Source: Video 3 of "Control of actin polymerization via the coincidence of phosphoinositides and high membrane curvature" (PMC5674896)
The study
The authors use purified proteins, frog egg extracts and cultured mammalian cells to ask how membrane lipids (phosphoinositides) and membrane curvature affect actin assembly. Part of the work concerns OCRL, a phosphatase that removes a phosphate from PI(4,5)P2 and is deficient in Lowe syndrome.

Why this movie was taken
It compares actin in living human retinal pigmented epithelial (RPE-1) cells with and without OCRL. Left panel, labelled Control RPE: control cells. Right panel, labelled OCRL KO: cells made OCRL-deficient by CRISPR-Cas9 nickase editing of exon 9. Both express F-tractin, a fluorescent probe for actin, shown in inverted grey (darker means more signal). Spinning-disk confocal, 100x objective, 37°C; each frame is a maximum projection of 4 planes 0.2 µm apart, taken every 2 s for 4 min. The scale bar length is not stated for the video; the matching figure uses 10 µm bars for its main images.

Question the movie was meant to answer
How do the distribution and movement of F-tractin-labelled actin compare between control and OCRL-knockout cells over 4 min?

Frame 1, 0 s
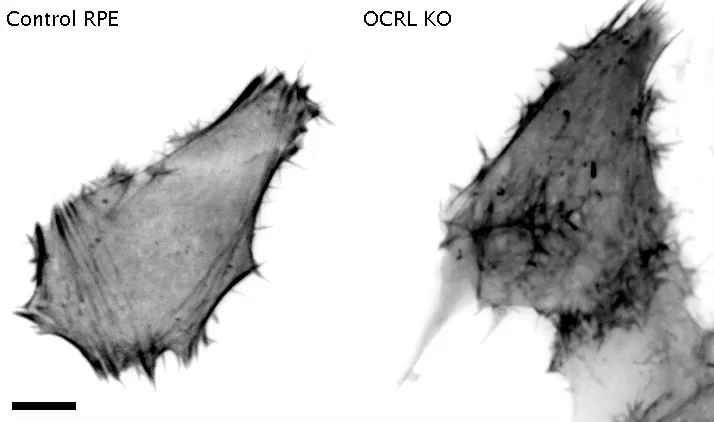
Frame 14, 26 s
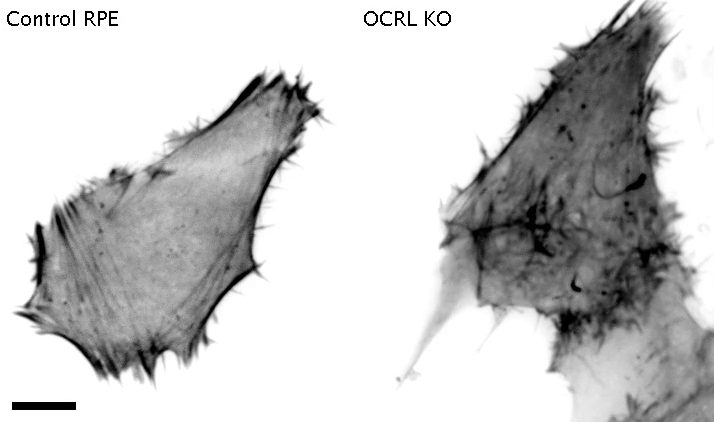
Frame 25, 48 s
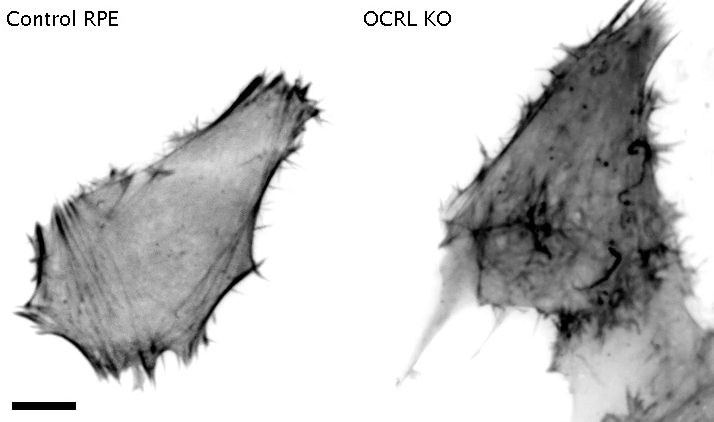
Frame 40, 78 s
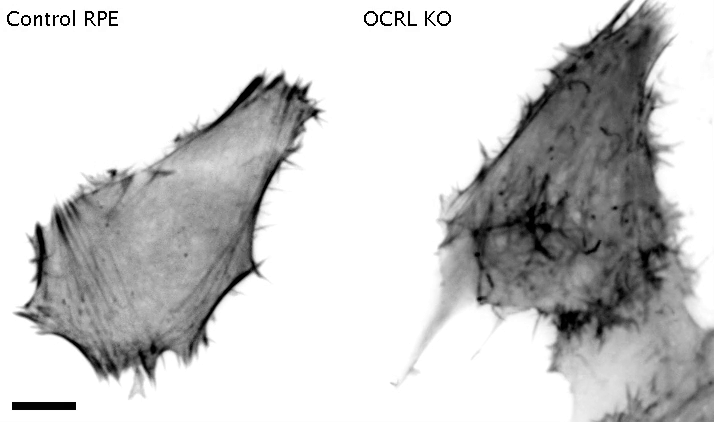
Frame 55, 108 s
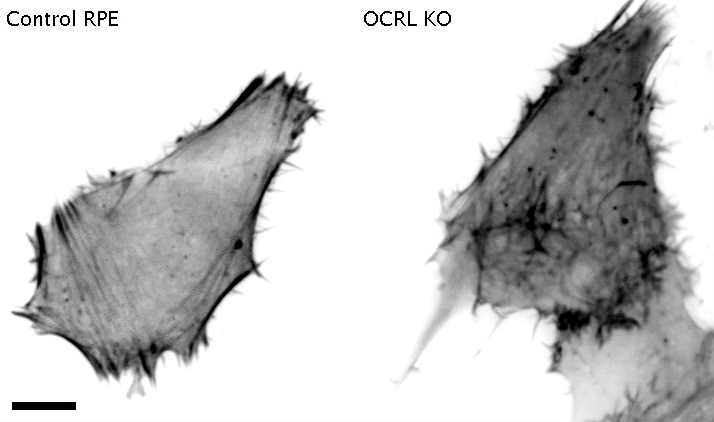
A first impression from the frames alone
Comet paths may turn with a preferred handedness. The frames show many long turns in the same rotational sense (anticlockwise as displayed). The first comet turns from the cell base toward the right margin, then toward the narrow end, and curls into a ring (0-54 s). The lower comet bends the same way (26-60 s), as do the segment leaving the stalled rod (74-88 s), the hooked right-margin comet (124-150 s), the dense rod's hairpin (178-192 s) and the last comet (232-240 s). Exceptions exist: the S-bend and margin U-turn (96-118 s) and the branched-cluster comet (120-134 s) turn the other way. Random steering should give no bias. A bias could reflect torque from helical filaments growing at a membrane patch, or a flattened helical path in a thin cell. This is a by-eye tally in one cell and not independent, because several turns may belong to one moving patch. It is inference, but the background and notes do not mention it.

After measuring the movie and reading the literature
No turning preference seen in actin comets
In four cells lacking OCRL the moving actin comets bend strongly, but 106 of 202 tracked paths turned anticlockwise and 96 clockwise, so the handedness seen by eye in one cell is not supported.

Cells lacking OCRL make actin comets that travel through the cytoplasm. The first reader saw many long paths in one cell bend anticlockwise and asked whether the comets have a built-in handedness.

The bends are real. There is almost no drift, and a time-coloured map shows continuous arcs. Tracing the long paths, partly with hand-interpolated points, the first comet nets +328°, the lower comet +176° and the dense rod +171°, where plus is anticlockwise. Against these, the S-bend and U-turn path nets -250° and a top comet -125°. Seven of 12 paths are anticlockwise, as a coin toss could give. Several of the reader's cases may also be one moving patch, because fronts run nearly continuously from frame 2 to frame 74.

I then tracked fronts automatically in this cell and in one comparable knockout cell from each of Videos 4, 5 and 6. This cell split 10 to 10, although its longer tracks leaned anticlockwise (8 of 12). The other three gave 42/82, 20/46 and 34/54. In all, 106 of 202 tracks were anticlockwise (52%, interval 45-60%), with a mean net turn of -1.0°. Merging tracks that could belong to one patch gives 78 of 151. Tracks away from the margin give 90 of 175. Single cells leaned either way at some thresholds, in both directions, and not consistently.

The method finds a bias when one is put in. Of 120 synthetic comets, 76 to 110 made anticlockwise were tracked as 57% to 84% anticlockwise. Its limit is crowding: in the dense Video 4 cell, 40 added anticlockwise comets moved the count only from 42/82 to 63/110. A weak bias stays open, and so do opposite senses on the upper and lower membranes, because every frame is a projection.

What is seen is that turns go both ways about equally in four cells. What makes a comet bend was not tested; uneven pushing by filaments is an inference. PMC3486854, opened here, summarises earlier reports both of curvature spread around zero and of helical paths for actin-driven objects. The source paper shows these curved paths in Fig 7A and similar ones in Figs 7F, 8B and S5F, but plots only comet density.

Strongly curved paths are confirmed; a preferred handedness is not supported.

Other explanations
These overlap with one another, so probabilities do not sum to one. 1. Strong chirality shared by these comets (65:35 or more), for instance from filament torque: 0.03; above the pooled and clustered intervals, though the Video 4 cell is underpowered. 2. Weak chirality, flattened helices, or opposite senses on two membranes cancelling in projection: 0.06; not excluded and not testable in maximum projections. 3. Margin or cell-shape guidance adding a local bias in this cell: 0.1; against it, interior tracks here are 8/16 anticlockwise and margin tracks 2/4. 4. Handedness only in long comets: 0.05; for it, 8/12 in this cell; against it, 36/70 over 40 px in the other three cells. 5. Drift or display artefact: under 0.02; drift is at most 0.2 px, and mirroring could reverse a bias but not create or remove one.

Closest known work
Nearest opened: PMC3486854 (passages by keyword), a model of actin propulsion compared with beads. Same: curved actin-driven paths; it summarises earlier work with curvature distributed around zero, and other work with helical paths from a persistent off-centre force. Differs: beads, not vesicles in OCRL-null cells; no left/right tally in the passages read. What is left as new is only a small null count in four cells. PMC3891563 (passages): undulating baculovirus comet paths explained by tethered filaments; no handedness seen in the passages read. PMC4358339 (passages): comets in Lowe patient fibroblasts; no handedness seen in the passages read. PMC10646037 (abstract only, a check, not opened): myosin IC rotates gliding actin filaments chirally. Right-handed helical Listeria paths are a lead from memory that the searches did not find.

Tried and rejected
Results that leaned one way: Video 3 tracks over 40 px (8/12, 10/15, 5/8 anticlockwise); Video 6 DMSO 34/54 with mean +23±12°, gone at the other thresholds (29/55, 15/31); Video 5 control siRNA mean +23±16° and +25±24° at two thresholds with counts 29/58 and 15/27; INPP4A siRNA clockwise (1/6 anticlockwise at the highest threshold, mean -71±23°; tracks over 40 px 1/8 at the middle one; 18/33 anticlockwise at the lowest). Directions differ between cells and thresholds and many subsets were looked at, so I do not read them as effects. All seven KO panels together: 115/224. Per-cell fractions 0.50, 0.51, 0.43, 0.63 (p 0.67). Tracks with extreme jitter (over 35° per 6 px) were dropped as likely mislinks. Control and rescued cells gave no accepted tracks. One paper id tried was not in the open collection.

